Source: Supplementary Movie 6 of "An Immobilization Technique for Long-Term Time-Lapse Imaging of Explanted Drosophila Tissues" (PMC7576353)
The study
The authors hold dissected Drosophila tissues in low-gelling agarose bathed in culture medium, film them for many hours by 2-photon microscopy, and ask which cell and tissue behaviours can be followed this way.

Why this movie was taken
It is part of the work on the developing optic lobe. The brain was explanted at the wandering third-instar stage (wL3). Genotype gcm>2xCD8::GFP (title card): membrane-tagged GFP, shown in white, labels lamina wide-field neurons (Lawfs), epithelial and marginal glia, and lamina precursor cells. The explant is oriented to show a cross-section of the lamina together with the dorsal arm of the lamina crescent. Single view, maximum intensity projection. Coloured dots are tracking marks: Lawfs first, glia in the second half; a dot stays at the last position seen if its cell leaves the plane. Clock hh:mm:ss; scale bar 20 µm; frame interval not stated.

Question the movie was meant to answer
How do the labelled neurons and glia behave over time, and can individual cells of each type be followed with this label?

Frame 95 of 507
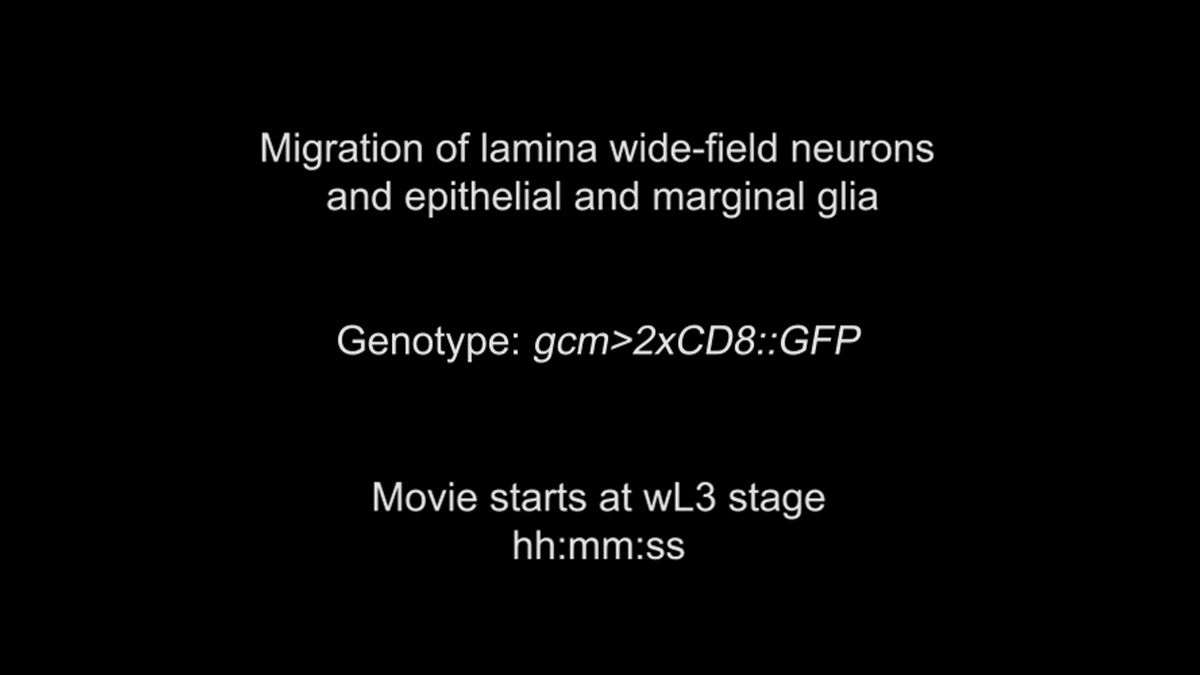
The system is the lamina of the developing fly optic lobe, the first visual relay, being built while photoreceptor axons arrive from the eye disc. In earlier work, those axons deliver Hedgehog, which drives lamina precursors through their last divisions, and the EGF ligand Spitz, which promotes neuronal differentiation. Glial precursor areas at the dorsal and ventral tips of the lamina crescent supply two very different migrants. Epithelial and marginal glia move into the lamina and settle in layers above and below the R1–R6 growth cones, whose stopping point depends on glia. Lamina wide-field neurons (Lawfs) instead travel to the medulla cortex and later send feedback processes to the lamina.

The transcription factor Gcm acts in both glial and neuronal lineages here, so gcm-driven CD8::GFP outlines the membranes of both migrants and of lamina precursors. Cell type must therefore be judged from position, shape and route. The experiment asks whether single Lawfs and glia can be followed along these routes in an explant.

The title card places the brain at wandering third instar, when lamina assembly is normally under way and both populations are being produced. No tissue is visible yet, so the explant's health and any migration remain to be seen.

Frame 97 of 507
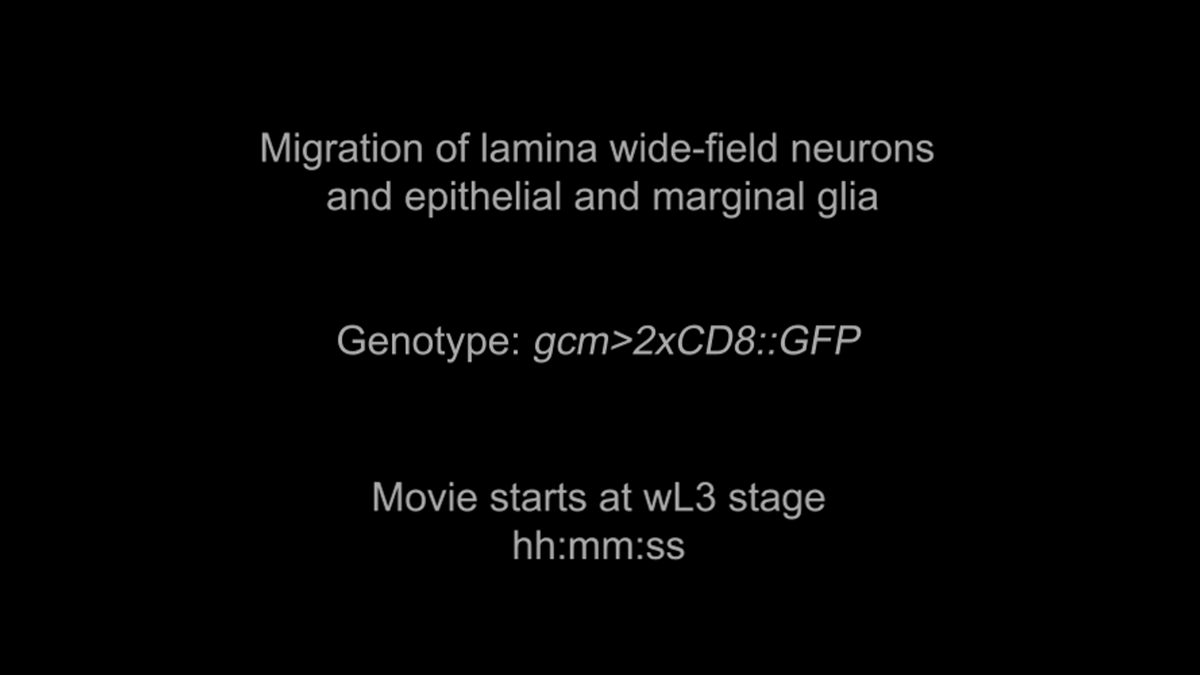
The brain explant is still not in view: only the title card is showing, and it is fading out, so these frames say nothing about Lawf or glial behaviour, and the dimming is not a loss of GFP. The state of the lamina at the start of culture remains unknown.

When tissue appears, the first thing to establish is where the gcm-labelled cells sit relative to the dorsal arm of the crescent. Cells already strung out between that arm and the medulla cortex or the lamina would suggest that migration had begun in the larva before dissection. Only displacement of individual cells over time would show that it continues in the explant.

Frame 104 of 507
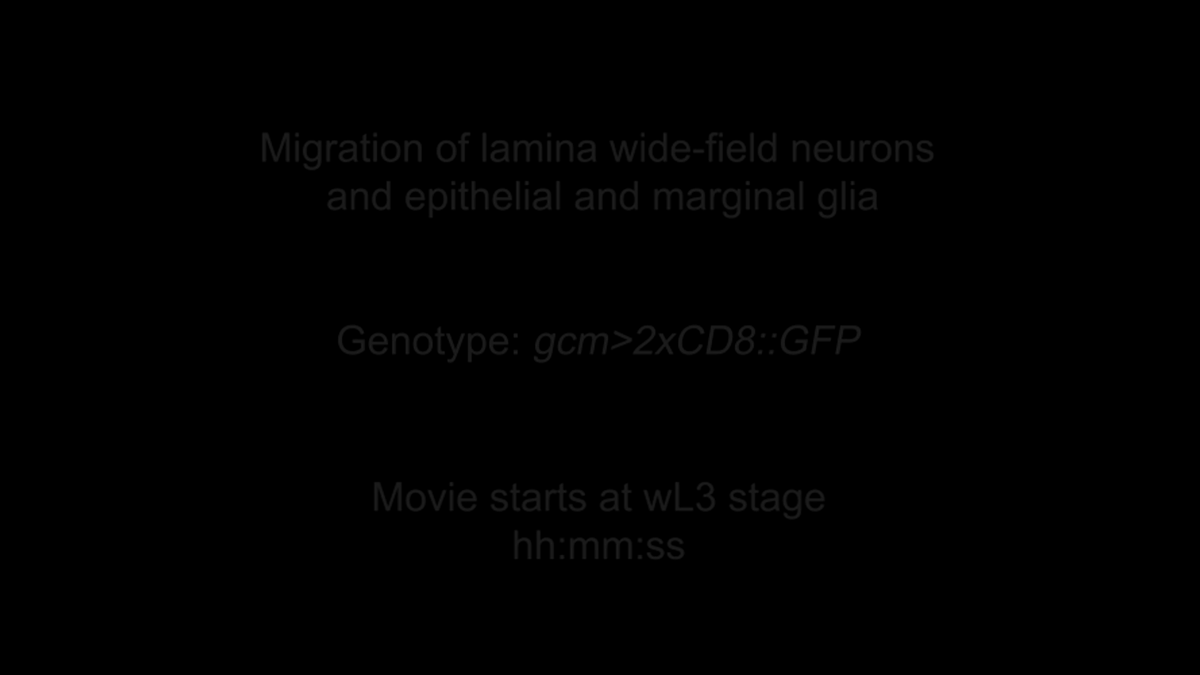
No gcm-labelled cell is in view yet: the title card has nearly faded out and no tissue has replaced it, so this interval adds nothing about how the Lawfs, glia or lamina precursors behave. No culture clock has appeared either, so developmental time in the explant cannot yet be counted.

One point will matter once the brain appears. Because CD8::GFP sits in membranes, it should show cell outlines and any leading or trailing processes, which could help tell an actively crawling cell from one carried along as the tissue grows or drifts. The same label will make neighbours hard to separate wherever cells are packed tightly, probably worst in the crescent and the precursor zone, and a maximum projection can lay cells from different depths over one another.

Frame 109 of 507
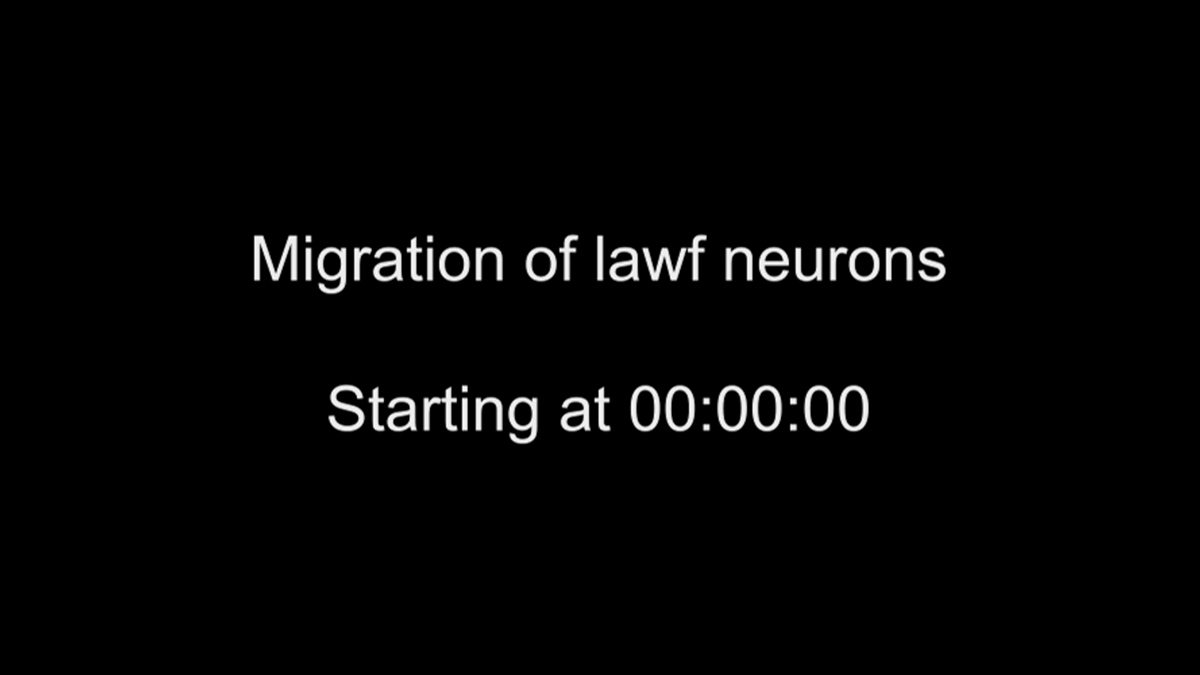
The lamina explant is still unseen, so this interval shows no behaviour of the gcm-labelled cells. The new card says the Lawf sequence starts at 00:00:00, so these neurons will be followed from the first recorded time point at wandering third instar. Zero marks the start of the recording, not the birth of the cells or the onset of their migration.

In earlier work, a progenitor domain at the edge of the outer proliferation center was found to produce both Lawfs and lamina glia. The two cell types can therefore start as neighbours carrying the same label, and their routes become the main way to separate them. Lawfs should leave the dorsal arm of the crescent toward the medulla cortex, whereas glia should enter the lamina. Tracks that diverge this way would support the assigned identities, but would not prove shared parentage.

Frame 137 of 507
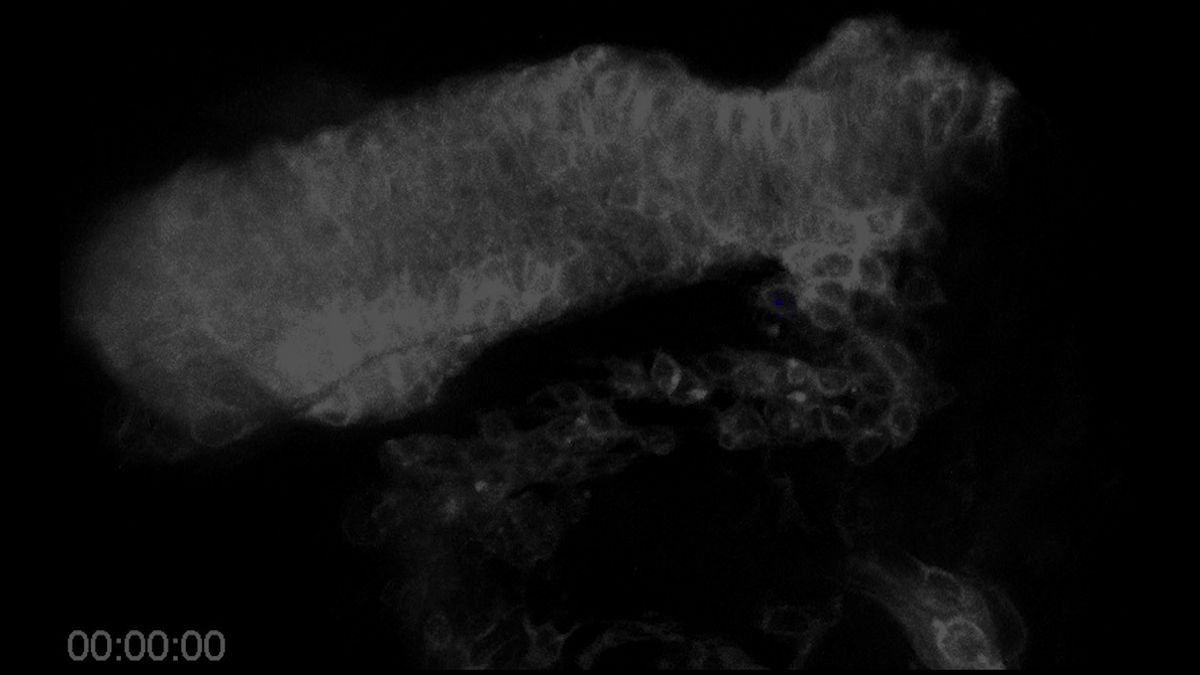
The lamina was already being assembled when culture began, and the gcm-labelled cells are already spread along what looks like the Lawf route. CD8::GFP outlines a thick band of tightly packed, partly elongated cells, most likely lamina precursors and their differentiating progeny. Along the inner margin of its far part, a thin unlabelled seam divides brighter tissue. It may be the plexus of R1–R6 growth cones between epithelial and marginal glia, although these axons carry no marker here.

At the other end, probably the dorsal arm of the crescent, rounder cells crowd together. From there, a looser chain bends beneath the lamina across an unlabelled gap, probably Lawfs entering the medulla cortex. This suggests that migration began in the larva, but a single time point cannot show movement. The first tracked cell sits at the cluster's edge, facing the gap, where its outline is separable, unlike those within the lamina. The dimness is the movie's fade-in, not weak GFP.

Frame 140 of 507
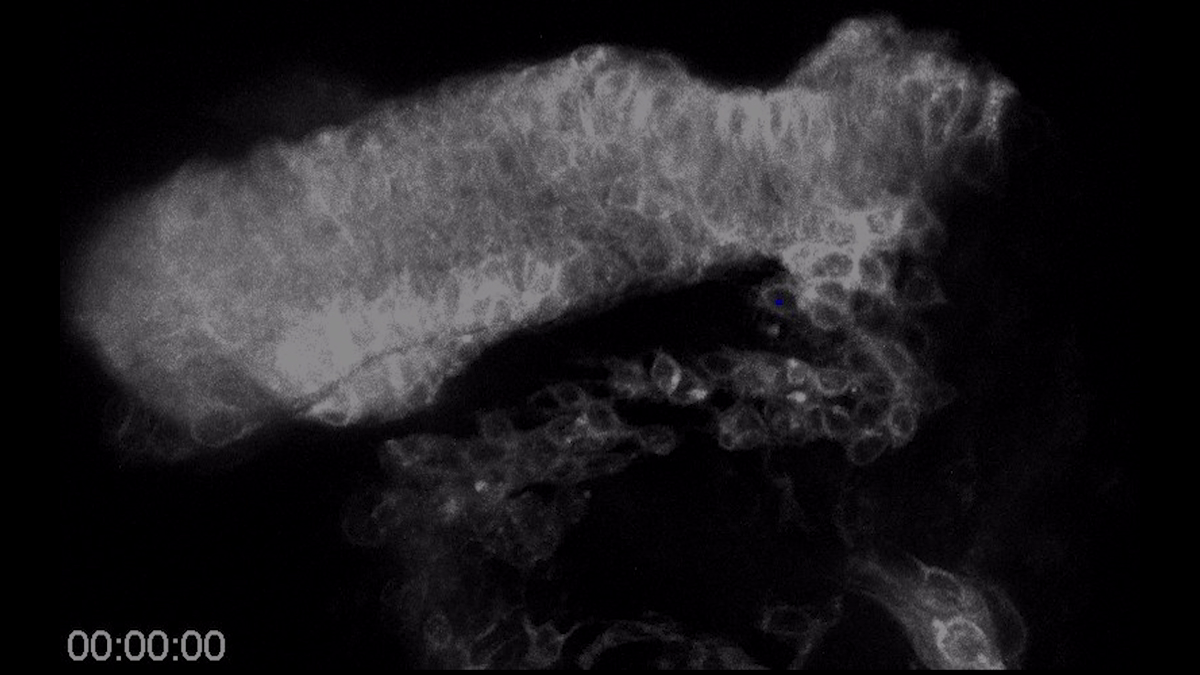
The explant has not moved on in developmental time: the clock still reads 00:00:00 and every cell keeps its place, so this is the same time point, and the brightening is the fade-in rather than a rise in gcm-driven GFP.

The clearer view sharpens the starting state. The cells of the chain below the lamina are mostly rounded to slightly elongated, with membrane GFP ringing unlabelled interiors. They lie close together, often touching, so Lawfs may travel as a loose stream rather than as isolated cells, though contact alone does not show collective migration. Beside the seam in the far lamina, elongated cells stand side by side on its outer face, with a thinner labelled layer on its inner face. This two-sided arrangement fits epithelial and marginal glia flanking the presumed growth-cone plexus, and suggests that glial layering was under way before dissection.

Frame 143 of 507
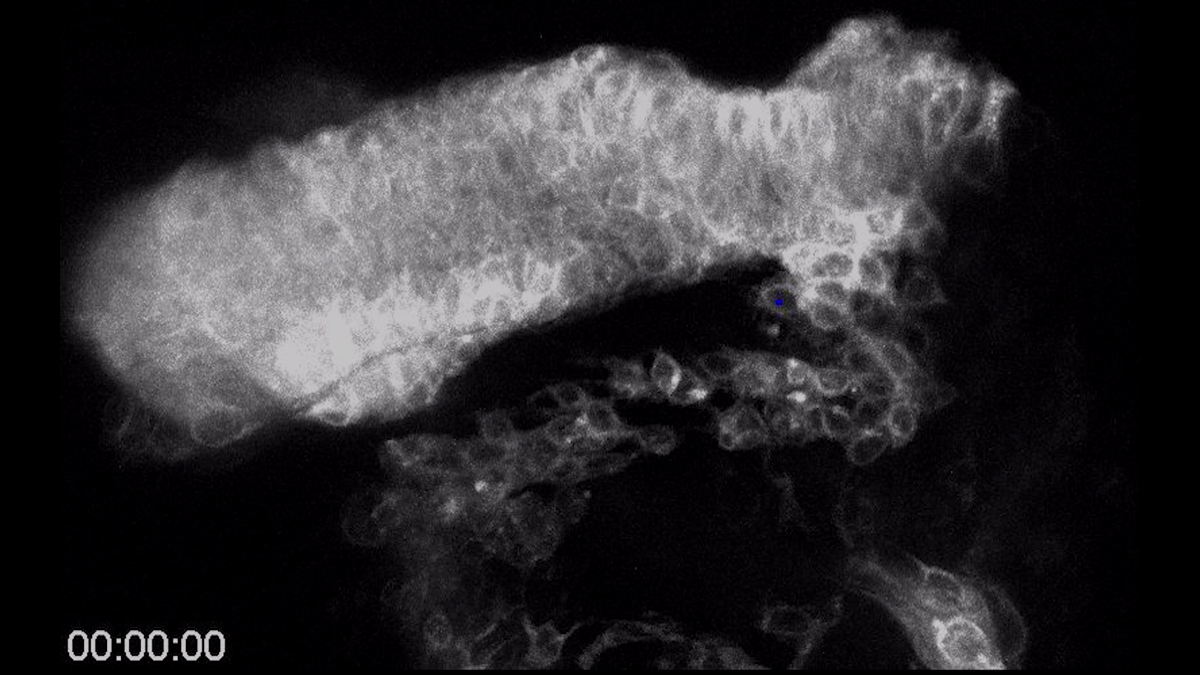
The explant is still at its first time point: the clock stays at 00:00:00, the tracked cell and its neighbours hold their places, and the brightening is the end of the fade-in. No migration, division or change in gcm-driven GFP can be read from this interval.

At nearly full brightness, the starting state shows uneven organisation along the lamina. The presumed growth-cone plexus is a sharp seam with labelled cells on both faces only in the far part of the lamina, and it fades before reaching the dorsal arm. Glial layering may therefore be less advanced near the arm, although a tilted section could also hide the seam there. A few larger, strongly outlined cells lie deep to the chain, well apart from it. Their size and separation set them apart from the small presumed Lawfs, so they may be another gcm-labelled type, possibly glia, and should not be counted as Lawf migrants on label alone.

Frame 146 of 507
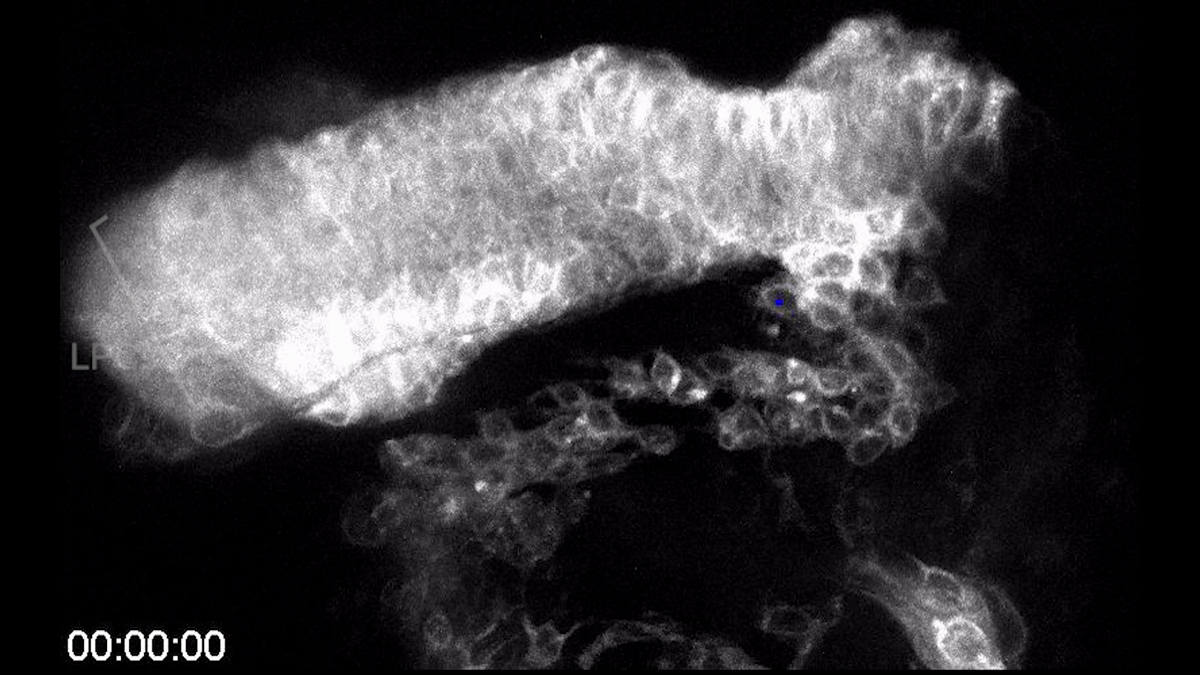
The explant is still held at 00:00:00 and no cell has moved, so the lamina shows no development over this interval. An emerging label, so far readable only as "LP", and part of a bracket now mark the far end of the thick outer band. They probably stand for lamina precursor cells, which would support the earlier reading of that band, although the bracket's full extent is not yet visible.

If so, the far lamina has a clear order: precursors and perhaps their young neuronal progeny fill most of its depth, and the brighter upright cells beside the seam are probably epithelial glia at its base. In earlier work, precursors assemble into columns along photoreceptor axon bundles before forming L1–L5 neurons. Some membrane outlines here run across the band's thickness, which fits columnar packing, but the dense GFP prevents individual columns from being traced.

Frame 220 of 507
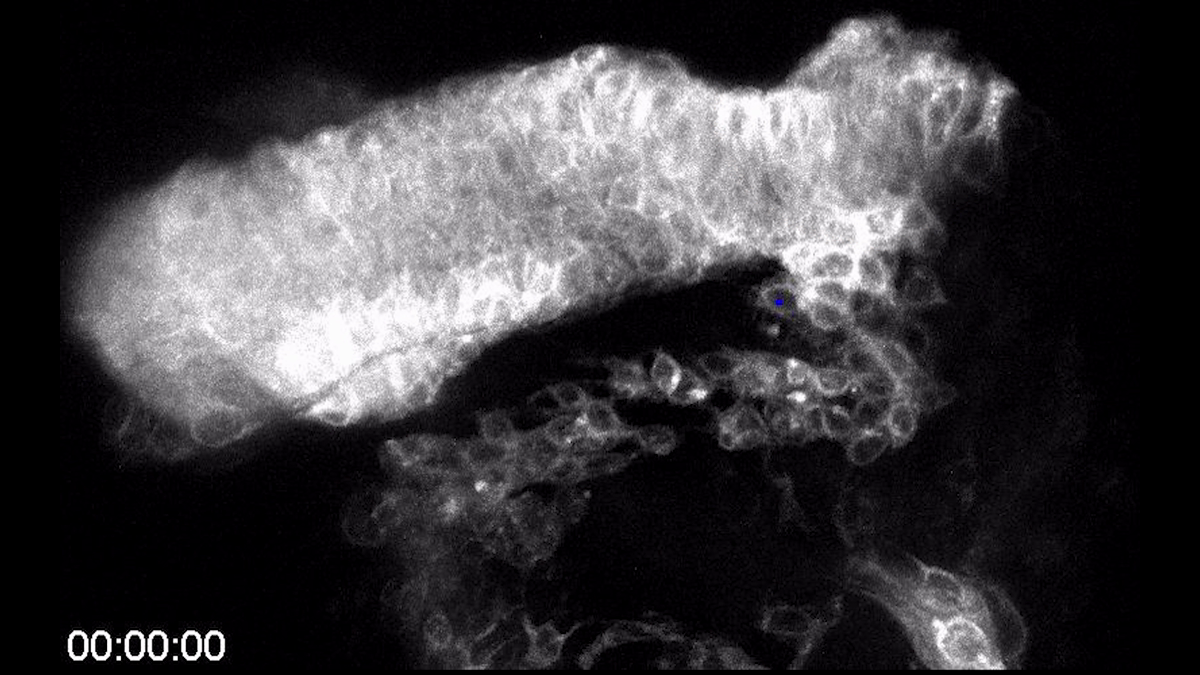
The lamina is still at its first time point, with no cell moving at 00:00:00, but the authors' temporary labels now identify its parts. The glial precursor domain is the rounded lobe at the dorsal end, where packed, partly elongated cells resemble an epithelium. The bright cluster of rounder cells, which I had placed in the arm itself, sits mostly at this lobe's inner border, so it is probably where newly made cells loosen and leave.

The Lawf bracket spans the tracked cell and the chain below, supporting the proposed route from dorsal domain toward medulla cortex. The LPC bracket covers most of the band's thickness, and glia are assigned to its inner margin. The bright upright cells just outside the seam fall near that boundary, so calling them epithelial glia remains tentative.

This arrangement fits one source feeding two destinations, but only the coming tracks can show cells taking these paths.

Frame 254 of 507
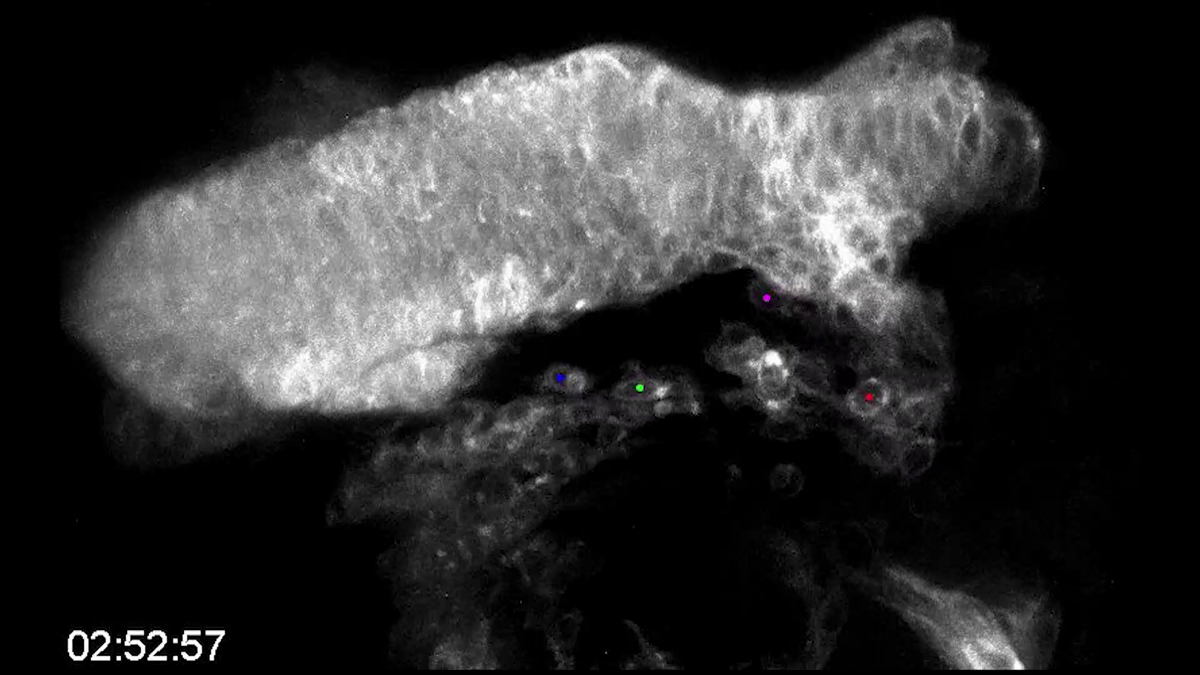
Lawfs are actively migrating in the explant: over almost three hours, the first tracked cell leaves the inner edge of the dorsal cluster, enters the unlabelled gap and travels about six cell diameters to the far part of the chain bordering the medulla cortex. The lamina and dorsal lobe shift far less, so tissue drift cannot explain this. Its pace is uneven, slow while detaching, then faster, nearly pausing around two hours and advancing again. Its outline alternates between round and tapered, probably as it extends and pulls itself forward, though no clear leading process resolves.

A second cell follows the same direction behind it, and newly marked third and fourth cells lie beside the cluster and at the chain's bend. Successive departures suggest a shared path, perhaps set by a guidance cue or substrate. The first cell crosses alone, so contact within a stream is not always required, refining my earlier suggestion. The chain looks sparser by the end, but cells may also have left the plane.

